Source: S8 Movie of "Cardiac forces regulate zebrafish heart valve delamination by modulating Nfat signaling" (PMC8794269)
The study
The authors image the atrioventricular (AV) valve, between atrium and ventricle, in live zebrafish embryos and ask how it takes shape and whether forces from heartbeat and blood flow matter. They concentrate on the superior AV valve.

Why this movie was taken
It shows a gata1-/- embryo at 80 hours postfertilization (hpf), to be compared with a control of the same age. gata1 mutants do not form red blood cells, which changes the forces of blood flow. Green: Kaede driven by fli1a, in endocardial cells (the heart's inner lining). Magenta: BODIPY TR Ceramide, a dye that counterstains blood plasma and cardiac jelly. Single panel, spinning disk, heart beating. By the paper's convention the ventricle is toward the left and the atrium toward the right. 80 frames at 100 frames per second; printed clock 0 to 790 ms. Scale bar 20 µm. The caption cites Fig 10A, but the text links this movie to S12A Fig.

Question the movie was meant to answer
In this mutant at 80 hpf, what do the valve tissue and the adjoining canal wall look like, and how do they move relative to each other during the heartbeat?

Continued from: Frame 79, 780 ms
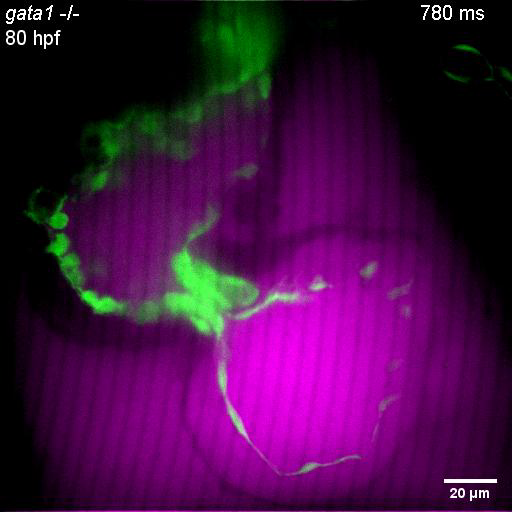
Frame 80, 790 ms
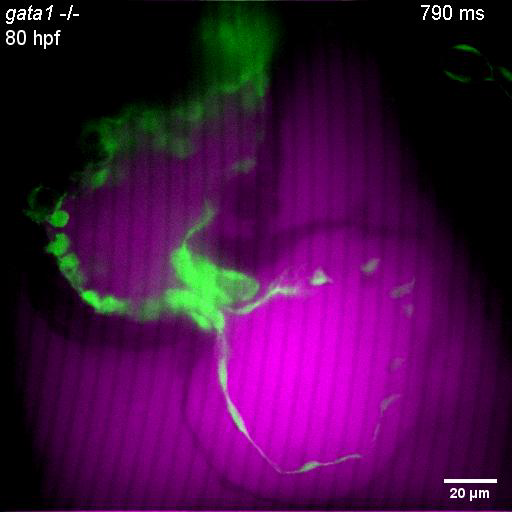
The heart is in early ventricular relaxation with the canal still closed when the movie ends. Ventricular endocardial cells on the outer wall barely move. The joined thickenings shift together about 2 µm away from the atrial floor, and the atrial roof lining rises a similar distance, so the canal is probably still being displaced while the atrium gains room. In the first beat the canal opened about 20–30 ms after this phase, so the second opening was not recorded.

Across nearly one and a half cycles, the superior valve tissue remains a thick, Kaede-rich mass of a bright luminal layer and a rimmed, dimmer layer on its wall side, joined to the chamber linings at both ends. The canal muscle, visible as an unstained band, outruns the mass during atrial systole and swings back past it in early diastole, but moves with it from closure to early relaxation. The mass is therefore soft and can shear along the wall, yet no plasma-filled space or free ventricular edge appears in this plane. In the paper's control of the same age, a thinner leaflet with a free ventricular end moves off the wall in each ventricular systole, opening a plasma-filled space about 10 µm wide. The mutant valve has thus not visibly delaminated; one embryo of each kind cannot show that missing red cells are the cause.

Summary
The heart pumps plasma by alternating two chambers, and the atrioventricular canal opens and closes between them. Fli1a-driven Kaede shows the linings; ceramide fills plasma and cardiac jelly, leaving muscle as an unstained band. After a brief pause, the atrium contracts from about 60–70 ms: its muscle shortens, the jelly inside it thickens from about 14 to 25 µm at the floor, and the endocardial sheet crumples inward about twice as far as the muscle, while the ventricle fills. The canal widens to about 10 µm by 90 ms, then narrows, and its two thickenings meet by 120 ms, as the atrium reaches its narrowest. The ventricle then shortens until about 200 ms against the closed canal while the atrium refills. As the ventricle relaxes, the canal reopens narrowly at 260–270 ms, and both chambers stretch slowly through a long diastole (380–610 ms). The second atrial contraction starts at about 620 ms, and the canal closes again by 670–690 ms. The ventricle contracts until about 760 ms, and the movie ends at 790 ms with the canal still closed.

Throughout, the superior valve tissue is a thick Kaede-rich mass. It stays joined to the chamber linings at both ends and deforms into an oblique band at each closure.

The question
In this plane the superior valve of the mutant has not visibly separated from the canal wall. It is a compact mass of a bright luminal layer and a dimmer, rimmed layer on the wall side (0, 170, 380 ms), which may be the bilayer that precedes leaflet release (PMC13025464). The ventricular lining runs onto the tip of the luminal layer, so there is no free edge, and no plasma enters behind it on either beat. In the same-age control movie, a thinner leaflet with a free ventricular end moves off the wall in each ventricular systole, opening a plasma-filled space about 10 µm wide toward the ventricle. The mutant mass is not rigidly fixed to the muscle. During atrial systole the canal muscle and the ventricular lining slide about 15–20 µm toward the atrium while the body of the mass follows by about 7 µm; in early diastole they swing back past it. From closure to early relaxation, when the control leaflet stands off the wall, mass and muscle move together. The paper's movie of this same embryo at 98 hpf is captioned as delaminated and shows a small cleft, which points to delay. Only one plane per embryo is shown, and attribution to missing red cells needs more embryos.

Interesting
1. Canal closure comes before marked ventricular shortening on both beats (120 and 670 ms). Both sides converge, the smaller thickening at least as far as the superior mass, which then presses on against it. Canal muscle, which closes cushions in other embryonic hearts (PMC6463132), or slowing inflow could start closure, with ventricular pressure sealing it. The order is fairly certain in this plane; the cause is a guess. A muscle calcium reporter with tracer particles would separate these.

2. The superior mass repeatedly shows a Kaede rim around a dim interior. The interior is darker in ceramide than plasma or atrial jelly and keeps some Kaede signal, so deeper or weakly labelled cells are likelier than a matrix-filled or plasma-filled space. The structure is reproducible; its identity is uncertain. Membrane-labelled volumes followed over hours would show whether the split arises there or between the two layers.

3. The interval between atrial contractions is about 550 ms (roughly 110 beats per minute), against about 325 ms (185 per minute) in the control movie and about 370 ms (160 per minute) in this same embryo at 98 hpf. Slow beating would alter valve loading independently of viscosity, so this pair of movies differs in more than red cells. The interval is well measured, but it is only one cycle, and anaesthetic or temperature could explain it. Longer recordings of siblings under identical conditions, with pacing to match rates, would test this.

